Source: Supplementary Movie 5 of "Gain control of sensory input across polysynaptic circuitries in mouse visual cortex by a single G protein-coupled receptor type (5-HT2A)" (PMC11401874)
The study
The authors use a light-activated receptor, mouse melanopsin carrying the C-terminus of the serotonin 5-HT2A receptor (mOpn4L-5-HT2A), to drive this receptor's Gq pathway in chosen neuron types of mouse primary visual cortex (V1), and test what this does to neuronal activity.

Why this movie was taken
It is one of a set of slice recordings used to test the tool under different drugs. Coronal V1 slice (250 µm) from a NEX-Cre mouse; pyramidal neurons were made to express mOpn4L-mCherry-5-HT2A and the calcium sensor GCaMP (green, brighter when calcium rises; the mCherry is not visible in this green view). The slice was pre-incubated with 9-cis retinal. Drugs here: TTX (blocks sodium-channel spikes), CNQX (blocks fast glutamate transmission) and U73122 (phospholipase C antagonist, used to block the Gq pathway). Single panel, two-photon imaging at 965 nm, 16× objective; photoactivation runs during the recording. The printed clock runs from 0.00 to 180.31, taken as seconds (about 3 min; 248 frames, about 0.73 s apart). No scale bar.

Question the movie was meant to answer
Under these drugs, does the calcium signal of the cells change during the recording, and if so when and in which cells?

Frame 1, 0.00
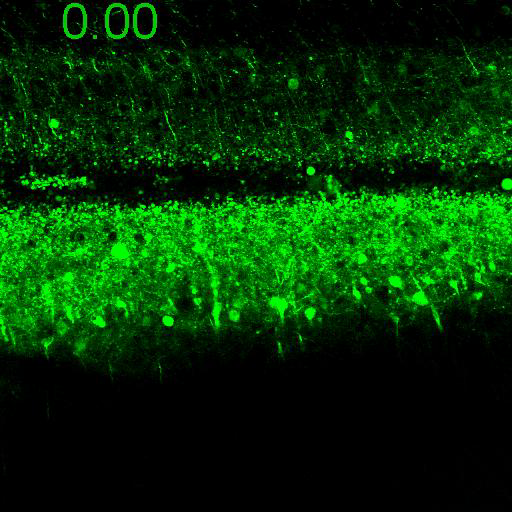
These are V1 pyramidal neurons whose light-activated receptor couples to Gq. Light isomerises the retinal bound to the melanopsin part; Gq then normally activates phospholipase C, which makes IP3 and diacylglycerol. IP3 can release calcium from the endoplasmic reticulum, while Gq signalling can also depolarise neurons by closing potassium channels, adding spikes and recruiting neighbours. Here TTX and CNQX should remove spiking and fast glutamatergic relay, leaving mostly cell-autonomous signals, and U73122 should cut the pathway at phospholipase C. A remaining light-linked calcium rise would suggest incomplete block or a phospholipase C-independent route; a flat signal would fit Gq-PLC dependence, though only against a recording without U73122.

At the start, GCaMP fluorescence is already strong and uneven. One band is packed with fluorescent processes, probably dendrites and axons, with somata and short stretches of thick dendrite along its far side. Across a dark gap, perhaps a pial boundary or fissure, the tissue is dimmer, with thin processes and scattered somata. Dark round spots are probably unlabelled cells or GCaMP-excluding nuclei. The brightest round somata may express much GCaMP or hold high calcium, possibly from slicing damage; near saturation, further rises there could be hidden. One frame gives a baseline, not evidence of activity.

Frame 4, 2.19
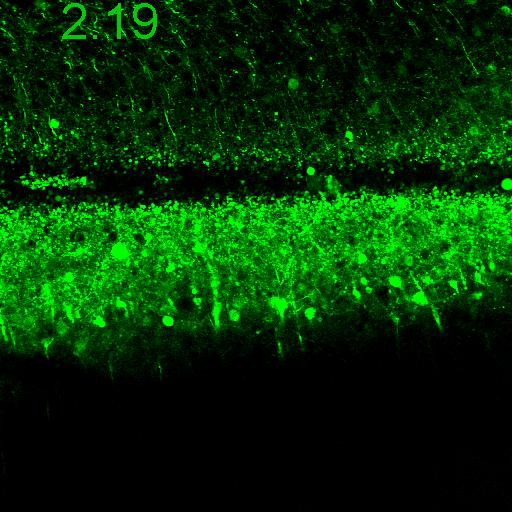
The pyramidal neurons hold their calcium steady over these first two seconds. The same somata, thick dendrites and dense processes stay at about the same GCaMP level, and no cell or dendrite shows a rise that outlasts frame-to-frame flicker. The far edge of the dimmer tissue does appear after the first frame, but all at once along a straight line and then stays put, so it is most likely incomplete acquisition of frame one, not calcium.

The absence of brief flashes fits silenced spiking and glutamate transmission, but two seconds is too short to prove it. It says little yet about U73122: Gq-driven IP3 signals in other cells often take seconds to build, and the frames do not show when photoactivation begins.

The newly visible tissue holds many thin, roughly parallel processes slanting toward the dark gap, probably apical dendrites, which strengthens the reading of the gap as a pial boundary.

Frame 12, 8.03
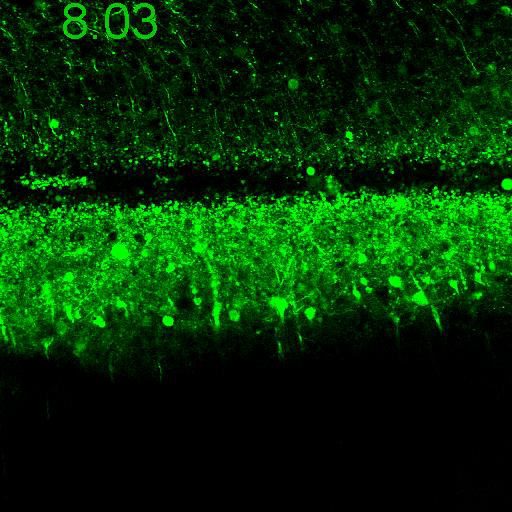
The pyramidal neurons show no calcium rise through 8 s. No soma, thick dendrite or patch of neuropil brightens and stays bright, and no wave travels from cell to cell. Instead, GCaMP fluorescence sags smoothly on both sides of the gap, by about 3% in the dense band since 2 s and by about 5% in the dimmer tissue. The brightest somata look unchanged, but they are near saturation, so a small fall there could be hidden.

A shallow loss shared by both tissues, with no cell leading, is probably early GCaMP bleaching under the scanning laser. A slow drop in resting calcium could look the same, since this is a single-wavelength sensor.

The longer quiet stretch strengthens the case that TTX and CNQX have silenced network activity. U73122 remains untested: if the light is already on, Gq-driven release has not appeared, but its onset is still not shown.

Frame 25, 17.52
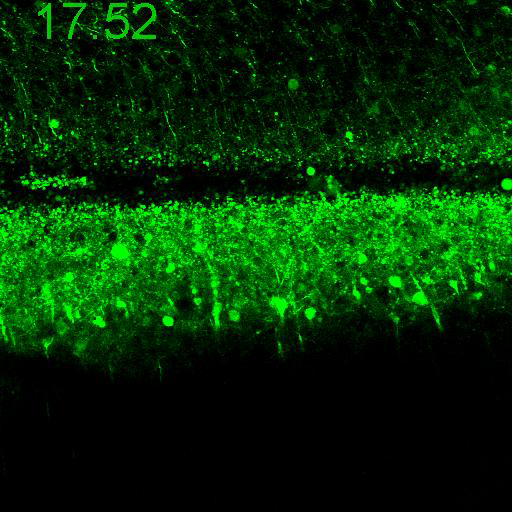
The pyramidal neurons still show no calcium rise by 17.5 s. No soma, dendrite or patch of neuropil brightens and stays bright. This includes the moderately bright somata along the deep edge of the dense band and in the tissue across the gap, where GCaMP is not near saturation and a clear rise should show.

The only trend is the slow sag continuing everywhere, without a step or a leading cell: since 2 s the dense band has lost about 5% of its GCaMP signal and the dimmer tissue across the gap about 9%, its unsaturated somata included. The same fine processes stay in place and sharp, so a focus shift is an unlikely cause. Bleaching remains the likeliest explanation, though a slow fall in resting calcium is not excluded.

About 17 s without flashes or waves fits TTX and CNQX holding the network silent. If photoactivation has been running, Gq-driven store release is now absent for longer than many IP3 responses take to begin in other cells, which would favour an effective U73122 block. The light's onset is still not shown, so this remains provisional.

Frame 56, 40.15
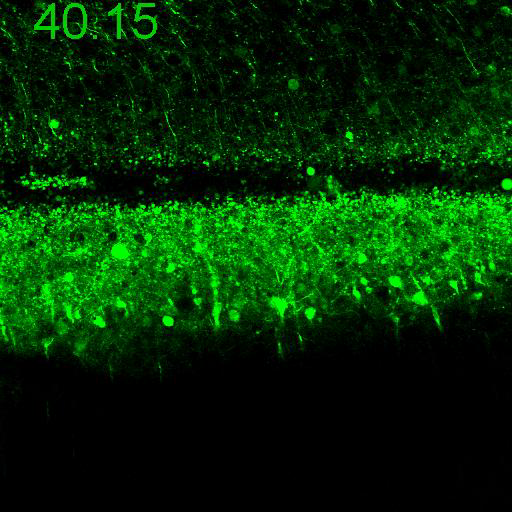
The pyramidal neurons still hold calcium without a rise through 40 s. The moderately bright somata along the deep edge of the dense band, their thick dendrites and the scattered cells across the gap keep the same relative GCaMP levels, and no cell or process brightens and stays bright. The neuropil is slightly dimmer by the end, with dark cell-sized profiles clearer, in keeping with the earlier slow sag and probably mostly bleaching.

TTX leaves voltage-gated calcium channels usable, so a strong Gq-driven depolarisation could still have raised calcium without spikes. The flat signal gives no sign of that route, or of IP3-driven store release. If the light is already on, this fits a phospholipase C block. However, U73122 is known from other work to disturb calcium stores too, so depleted stores could also keep the cells quiet. Light onset is still not shown.

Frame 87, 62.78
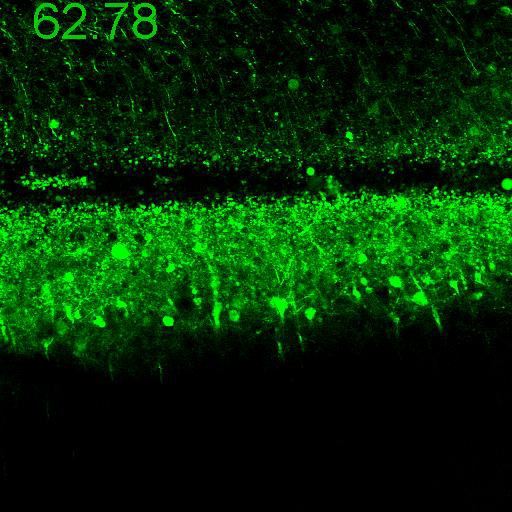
The pyramidal neurons still show no calcium rise through 63 s. The moderately bright somata and thick dendrites along the deep edge of the dense band keep their GCaMP levels, as do the scattered cells across the gap, and no soma, process or patch of neuropil brightens and stays bright. The neuropil sags only slightly further, without a step or a leading cell, so slow bleaching remains the likeliest cause.

Over a minute without a transient strengthens the case that TTX and CNQX keep spiking and glutamate relay silent. It also gives a slow Gq signal more time to appear: in other cells, IP3-driven release typically shows within seconds to tens of seconds of receptor activation. If the receptor is being lit, its absence fits U73122 stopping the pathway at phospholipase C, although depleted stores or weak receptor activation would look the same. The light's onset is still not shown.

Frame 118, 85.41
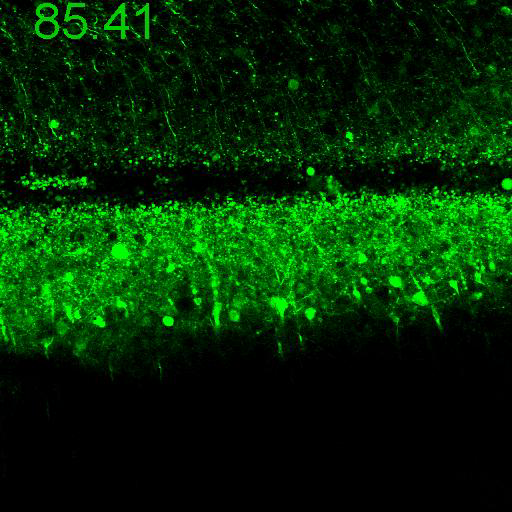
The pyramidal neurons still hold calcium without a rise through 85 s. The moderately bright somata and thick dendrites along the deep edge of the dense band keep their GCaMP levels, and no cell, process or patch of neuropil brightens beyond flicker. The neuropil of the dense band and the tissue just across the gap are at most slightly dimmer, without a step or leading cell, which still fits slow bleaching better than a calcium response.

The silence continues to fit TTX and CNQX blocking spikes and fast glutamate relay. It also gives no sign of store release, as expected if U73122 stops Gq signalling at phospholipase C. Melanopsin-based receptors can keep signalling after light in other cells, so a delayed or sustained rise would probably have had time to show if the receptor has already been driven. The frames do not reveal that timing, so weak activation or depleted stores remain possible.

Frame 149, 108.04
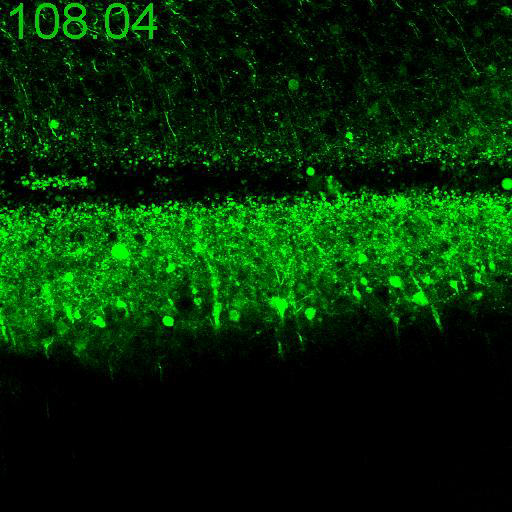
No soma shows a calcium rise through 108 s, but the tissue is no longer wholly silent. At about 101 s, in the dimmer tissue just across the gap, a small branched territory around one very bright soma brightens abruptly. GCaMP rises by about 11% over the whole patch and roughly 25% in single branches within one frame, then fades over about 5 s. The soma itself is too near saturation to follow. Near 102 s a smaller patch of neuropil in the dense band rises by about 9% and fades within some 3 s. Neither signal spreads, and nearby cells do not follow.

These are probably local calcium transients in processes, perhaps dendrites or glia. TTX and CNQX leave NMDA receptors, voltage-gated calcium channels and spontaneous store release usable. A single source cannot be named from these frames, and nothing shows that light caused them.

The unknown light onset may matter less than earlier notes implied. Mouse melanopsin absorbs best near 484 nm [PMC3619500], and 965 nm two-photon excitation delivers roughly that energy, so the scanning laser itself probably activates some receptor from the first frame. If so, the receptor has been driven for well over a minute without a somatic response, as expected if U73122 blocks phospholipase C. Weak activation, depleted stores, or a response already present at the start remain possible.

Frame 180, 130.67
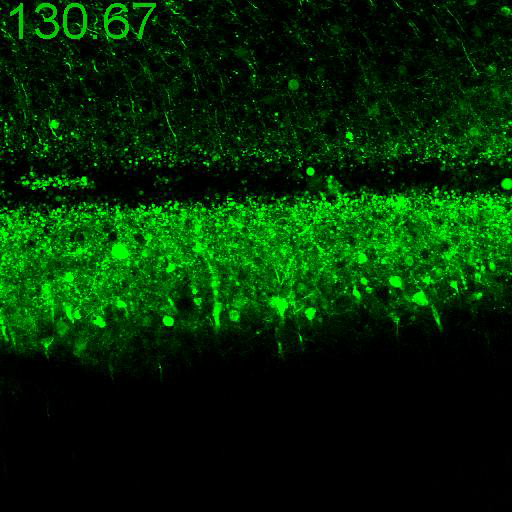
The somata still show no calcium rise through 131 s, along the deep edge of the dense band or across the gap, and no signal spreads through the neuropil. One more local transient appears at about 115 s, in fine processes of the dimmer tissue near another bright soma and far from the patch that lit up at 101 s. GCaMP rises by about 14% within a frame and fades over some 3 s, so isolated processes can still raise calcium although the cell bodies stay quiet.

A slower change also stands out. A neuron near the deep edge loses the thin dendrite on the gap-facing side of its soma. The dendrite begins to fade after about 108 s, is half lost by about 115 s and is nearly gone by the end, while its soma and the thicker dendrite on the other side keep their level. A bright process of another cell at the same edge fades over the same period, whereas neuropil closer to the gap barely changes. Neighbouring structures fading together in one corner suggest that this part of the tissue is settling slightly in depth, rather than a calcium fall confined to one dendrite, although early dendritic damage is not excluded. Slow drift may therefore have added a little to the sag there.

The continued lack of a somatic rise remains as expected if U73122 blocks phospholipase C, with the same alternatives open.

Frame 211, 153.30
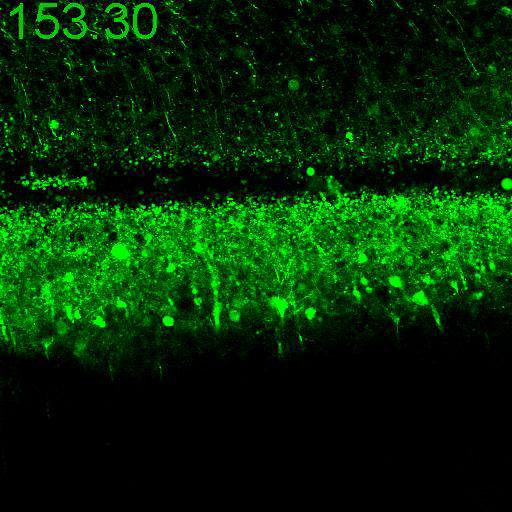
The pyramidal neurons still show no calcium rise through 153 s, and no further local transient appears in the processes. The moderately bright somata along the deep edge of the dense band, and the dimmer cells across the gap, keep their GCaMP levels. Only the corner of the deep edge that began to fade earlier goes on losing signal, with one bright process down by about another 15%, in keeping with continued local settling in depth. Elsewhere the neuropil sag has nearly levelled off.

This steadiness bears on the depleted-store alternative. If U73122 were emptying the endoplasmic reticulum now, the leak, or the calcium entry that store loss often triggers in other cells, would probably lift somatic GCaMP; no such lift appears. Stores emptied before recording would still look flat, so the alternative is narrowed rather than excluded. A phospholipase C block remains a good fit, with TTX and CNQX keeping the network silent, but a missing response cannot by itself show where the pathway stops.

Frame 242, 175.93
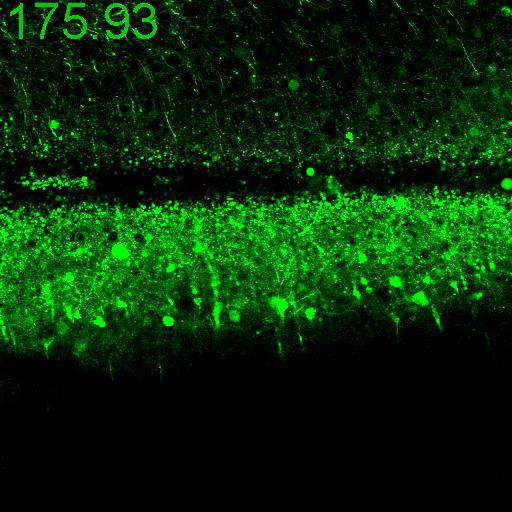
The pyramidal neurons still show no calcium rise through 176 s, almost the end of the recording: the moderately bright somata and thick dendrites along the deep edge of the dense band, and the dim somata across the gap, hold their GCaMP levels to within a few percent since 153 s, with no delayed cell, no local transient and no spreading signal. Fine processes stay equally sharp, so the plane is now stable.

For cell bodies, then, the answer is no detectable response, early or late. That is what TTX, CNQX and an effective phospholipase C block together would predict. The few brief transients seen in processes between about 101 and 118 s show that GCaMP can still report calcium here and that some calcium source still works. They do not show that these somata could still answer Gq, because their source is unknown. A comparable slice without U73122, or a stimulus that bypasses the receptor, would be needed to show that.

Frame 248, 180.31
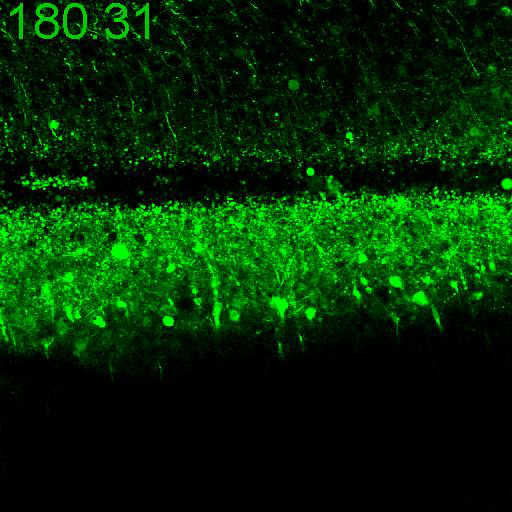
The pyramidal neurons end the recording as quiet as they have been for most of it: over the last 4 s no soma, dendrite or patch of neuropil gains GCaMP signal beyond flicker, either along the deep edge of the dense band or across the gap.

Over three minutes, the only broad trend was the sag, about 10% in the dense band and 19% in the dimmer tissue, steepest at first and then slowing. Bleaching explains it most simply, with drift adding a little at one corner of the deep edge. If the scanning laser drives the receptor from the start, decay of a small early calcium rise could contribute. No rise was seen at onset, so that is a guess.

The somata therefore behave as expected if TTX and CNQX silence spiking and glutamate relay and U73122 stops Gq signalling at phospholipase C. In cultured cortical neurons carrying a related melanopsin-5-HT2A construct, U73122 likewise removed the light-driven calcium signal that persisted in TTX and CNQX [PMC6376006]. Attributing the silence here to U73122 still depends on comparison with a recording in TTX and CNQX alone.

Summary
These V1 pyramidal neurons carry a melanopsin-based receptor that, when lit, should drive Gq, phospholipase C and IP3, releasing stored calcium; Gq can also depolarise neurons and recruit neighbours through spikes and glutamate. Here TTX and CNQX should remove that network route, and U73122 should stop the pathway at phospholipase C.

From 0 to 180 s no soma showed a sustained GCaMP rise. Three small patches of processes flashed briefly: a branched patch around a bright soma across the gap at about 101 s (about 11% over the patch, about 5 s), neuropil in the dense band at about 102 s, and fine processes across the gap at about 115 s. None spread. Fluorescence sagged everywhere, by about 10% in the dense band and 19% in the dimmer tissue, with about half of that in the first 20 s. From about 108 s one neuron near the deep edge lost its gap-facing dendrite from view while its soma stayed bright, and a neighbouring process faded with it, probably through a small local depth shift. The 965 nm scan probably excites melanopsin too, so the receptor may have been driven throughout.

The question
For cell bodies, no: apart from the sag, calcium did not detectably rise in any resolvable soma, early or late. The frames at 0.00, 17.52, 85.41, 130.67 and 180.31 show the same somata without a rise on both sides of the gap. In processes there were only the three brief, isolated transients between about 101 and 118 s, of unknown cause. The movie answers clearly for unsaturated cells. It answers only partly overall, because near-saturated somata could hide rises and light onset is not marked.

On its own it cannot show that U73122 caused the silence. The paper's companion recording in TTX and CNQX alone (Supplementary Movie 3) makes that likelier: there about ten cells or processes brighten by more than 20% within 8 s of the start, several of them severalfold, and two somata show a slow second rise that lasts until about 75 s. In U73122 alone (Supplementary Movie 4) some cells still flash or rise, so both drug groups together give the quietest field. These are different fields with different expression, one recording each, so weaker receptor activation or depleted stores here are not excluded.

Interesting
The dense band is much brighter than the tissue across the gap. It may have received more virus, with the gap separating two pial surfaces; fairly likely. Imaging mCherry and a pial marker would test this, and show whether receptor expression also differs.

Three local transients survive TTX, CNQX and U73122. They could be NMDA-receptor or voltage-gated calcium entry in dendrites, spontaneous store release, or glial signals if glia carry GCaMP; low confidence. An NMDA antagonist, a calcium-channel blocker and a glial marker would separate these, and a recording without the receptor would show whether light matters.

Several somata are round, evenly filled and very bright throughout, without a dark nucleus. They may be overexpressing or damaged cells with high calcium, and so poor reporters of Gq signalling; moderately sure. A viability dye, GCaMP lifetime imaging and a calcium ionophore would separate expression from calcium and show the remaining range.

The sag slows after the first tens of seconds. Bleaching is the simplest cause, but a similar sag appears with TTX and CNQX alone, while the first drug-free control stays nearly flat and the U73122-alone slice rises slightly. So U73122 is not needed for it, and a fall in resting calcium once spiking and glutamate relay are blocked, or decay of an early laser-driven rise, could contribute; low confidence, since laser settings may differ between recordings. Slices without the receptor, a calcium-insensitive reference fluorophore and lower laser power would distinguish these, and a dark interval would show whether the signal recovers.

